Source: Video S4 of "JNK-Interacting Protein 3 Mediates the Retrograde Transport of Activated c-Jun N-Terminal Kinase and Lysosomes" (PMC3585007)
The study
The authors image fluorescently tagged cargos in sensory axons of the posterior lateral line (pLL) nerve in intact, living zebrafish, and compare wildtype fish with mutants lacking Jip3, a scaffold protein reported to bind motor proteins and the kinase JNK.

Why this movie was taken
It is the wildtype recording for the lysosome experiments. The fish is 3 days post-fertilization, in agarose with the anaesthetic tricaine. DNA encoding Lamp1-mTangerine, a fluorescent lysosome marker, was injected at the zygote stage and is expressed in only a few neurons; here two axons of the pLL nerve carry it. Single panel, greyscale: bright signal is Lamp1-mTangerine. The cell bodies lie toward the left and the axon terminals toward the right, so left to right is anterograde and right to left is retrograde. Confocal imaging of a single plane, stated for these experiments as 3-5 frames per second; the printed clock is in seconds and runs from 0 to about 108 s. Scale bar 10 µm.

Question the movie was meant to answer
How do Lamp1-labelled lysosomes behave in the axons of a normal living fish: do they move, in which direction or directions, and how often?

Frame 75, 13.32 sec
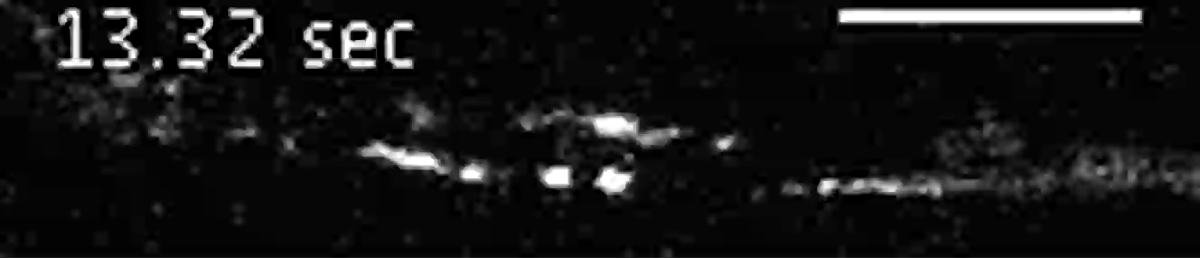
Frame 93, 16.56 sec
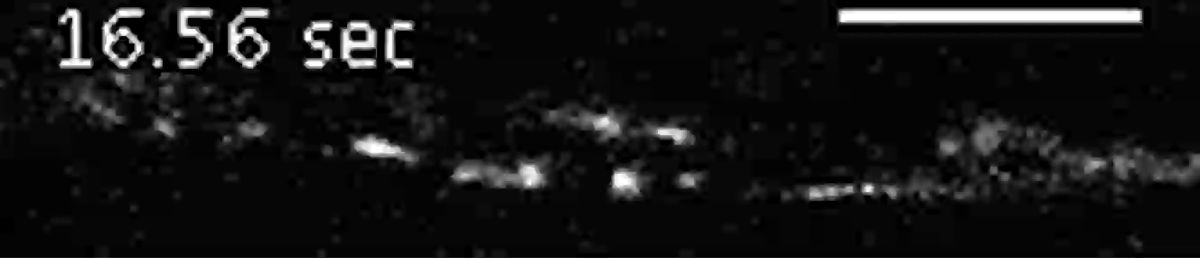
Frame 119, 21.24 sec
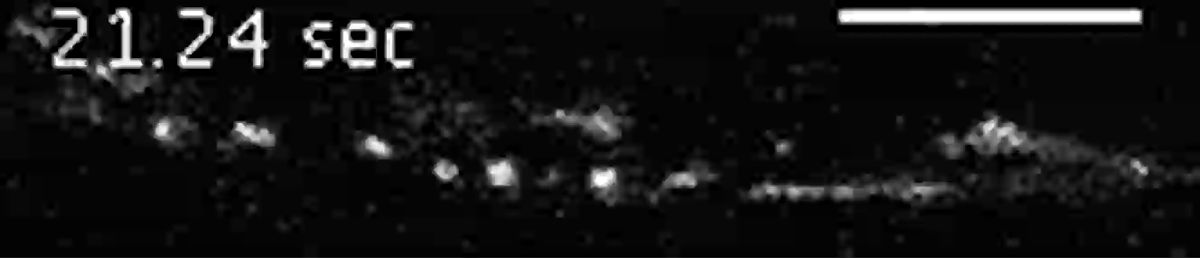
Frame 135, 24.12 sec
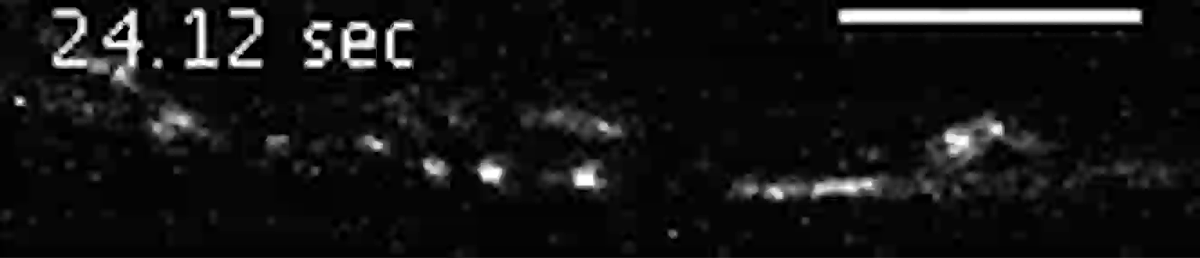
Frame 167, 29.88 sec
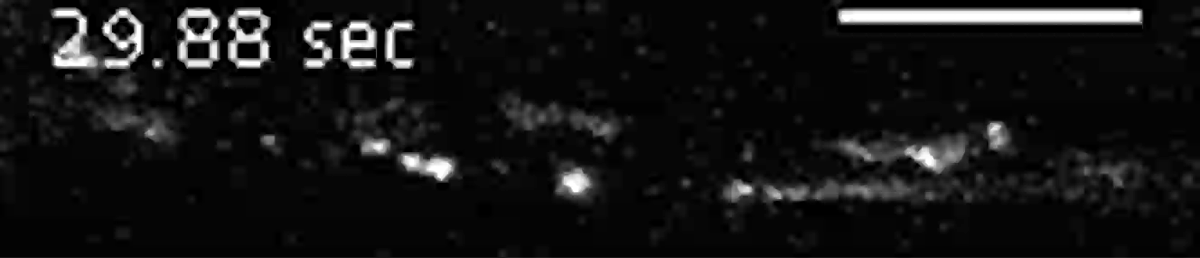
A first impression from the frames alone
A very long thin Lamp1 structure grows slowly toward the cell bodies and collapses abruptly, in a sawtooth. Seen: the line is about 4 µm long at 13 s and well over 11 µm late in the movie (about 14 µm at 82 s if its faint ends are included). Its inward tip advances at about 0.3-0.4 µm/s, then loses about 2.5-3 µm within about 0.7 s at 86 s and again at 101.5 s. It retreats more slowly at 60-62 s. The rest of the line stays visible during the sudden losses. Known: in axons, microtubule plus ends point toward the terminal, so slow inward growth cannot be membrane riding a growing plus end. Inference: dynein may draw out a Lamp1 tubule that recoils or loses its tip when tension exceeds attachment. A file of small vesicles, or the axon tilting through the single focal plane, remains possible. A sawtooth tubule this long in the axon of a living fish is not covered by the background.

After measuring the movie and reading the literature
Long axonal lysosome thread grows, then shortens abruptly
In one nerve fibre of one living zebrafish, a thin line of lysosome-marker signal up to about 14 micrometres long creeps toward the cell body and twice suddenly loses 2.5-4 micrometres from its tip in about a second or less.

The lower axon in this wildtype movie contains a thin Lamp1 line whose end nearest the cell body moves in a sawtooth: 1 line, 1 axon, 1 fish, with 2 abrupt losses and 1 slower retreat. The elastic-recoil reading failed its one available test, and continuity and motor tests cannot be run on this file.

In a kymograph the line is an evenly filled block with a sharp inward edge and a nearly fixed terminal-side edge. It lengthens from 3.7 to 14.3 µm. Its tip advances at about 0.1 µm/s early and 0.3-0.4 µm/s later. It retreats 2.3 µm over 3.5 s near 60 s, then loses 3.0-3.8 µm and 2.5 µm, each in about a second or less, near 86 s and 101.5 s. Growth resumes clearly after the first loss only.

These are not duplicate frames or a field shift. Defocus is disfavoured, because the edge sweeps from the tip over several frames and vesicles or faint spots are still seen in vacated stretches. It is not excluded: at the second loss a separate band about 7 µm away fades too, one spot dims by a quarter, and the rest of the line dims about 5% at both losses.

The likeliest structure is a membrane tubule. A chain of vesicles would have to move its front as a unit. Continuity remains inferred.

Recoil into the visible line should raise its signal by roughly what disappeared. In 2 of 2 losses it does not: about 2000 units vanish, and neither the line nor the region beyond gains that. After the first loss faint spots ahead of the line move toward the cell body; after the second only a small spot near the old tip is seen. Breakage, or retraction into an unseen store, fits better. Dynein fits the direction but was not tested.

The form was seen in 0 of 4 other Lamp1 movies: not in the mutant S5, nor in S9-S11, which are less well resolved.

The source plots it without comment: Figure 2I has the notched grey block, while the passages read treat only particles. Figure 8 shows no recognisable block. Figure 2I's time axis differs from the movie clock, so speeds are uncertain by about 20%.

The nearest known result is tubular, dynactin-linked lysosomes in cultured mouse axons; lysosomal tubules extend, retract and shed vesicles in fly muscle. What is left as new is the length and inward sawtooth in one living vertebrate axon, within an open-paper search only.

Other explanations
Axon tilting through the focal plane: about 12%. For: at loss 2 a second band about 7 µm away fades within about a second, one spot dims by a quarter, and the rest of the line dims 5% at both losses. Against: loss runs from the tip with an unchanged sharp edge, field shift is zero, another spot keeps its brightness, bright lysosomes at x=325-375 hardly change at loss 2 and vesicles or faint spots are still seen in vacated stretches. A file of small vesicles: about 10%. For: grainy line, and bright spots move within it in both directions. Against: even fill and an edge that moves as one; graininess is expected from noise. Lamp1 in ER or biosynthetic carriers instead of lysosomes: about 15%, compatible with a tubule; no acid or lumenal dye here. Kinesin or microtubule sliding: possible, untestable. Compression or duplicated frames: under 2%.

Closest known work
Nearest: PMC10621996 (opened, passages): tubular Lamp1-GFP lysosomes in axons of cultured mouse cortical neurons, more motile than the rest; a dominant-negative p150Glued fragment prevents tubular lysosomes (in the cells tested), and motor pulling is proposed. Left as new: more than 10 µm long in a living vertebrate axon, inward growth with abrupt tip losses. Others, all opened in passages: PMC10002637, grossly elongated LMP-1 tubules in living worm neurons when RME-8 is lost, not persistent in wildtype; PMC4574298, lysosomal tubules that extend, retract and shed end vesicles in living fly muscle; PMC12459091, damage-induced LRRK2 tubules that grow to plus ends via JIP4 and retract by RILPL1-dynein, opposite polarity to here; PMC11868546, newly made LAMP in tubular carriers in neurons; PMC5412567, endosome tubule fission needs spastin.

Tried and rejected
Per-frame step fit: too noisy because of passing vesicles, replaced by a path-based tip track. Collective-step detector across movies: dominated by moving vesicles and did not rank the two known losses, so it fails as a control and is not used. Pile-up test for recoil: negative at 2 of 2 losses. Conserved-membrane stretching: density falls about 45% for a 2.7-fold length gain, less than the 63% expected, but bleaching was not corrected. Tip shedding: bright features reach the tip near frames 300 and 350-370 and two dimmer vesicles leave each time; seen by eye, not quantified, and vesicles passing on a separate track would look alike.

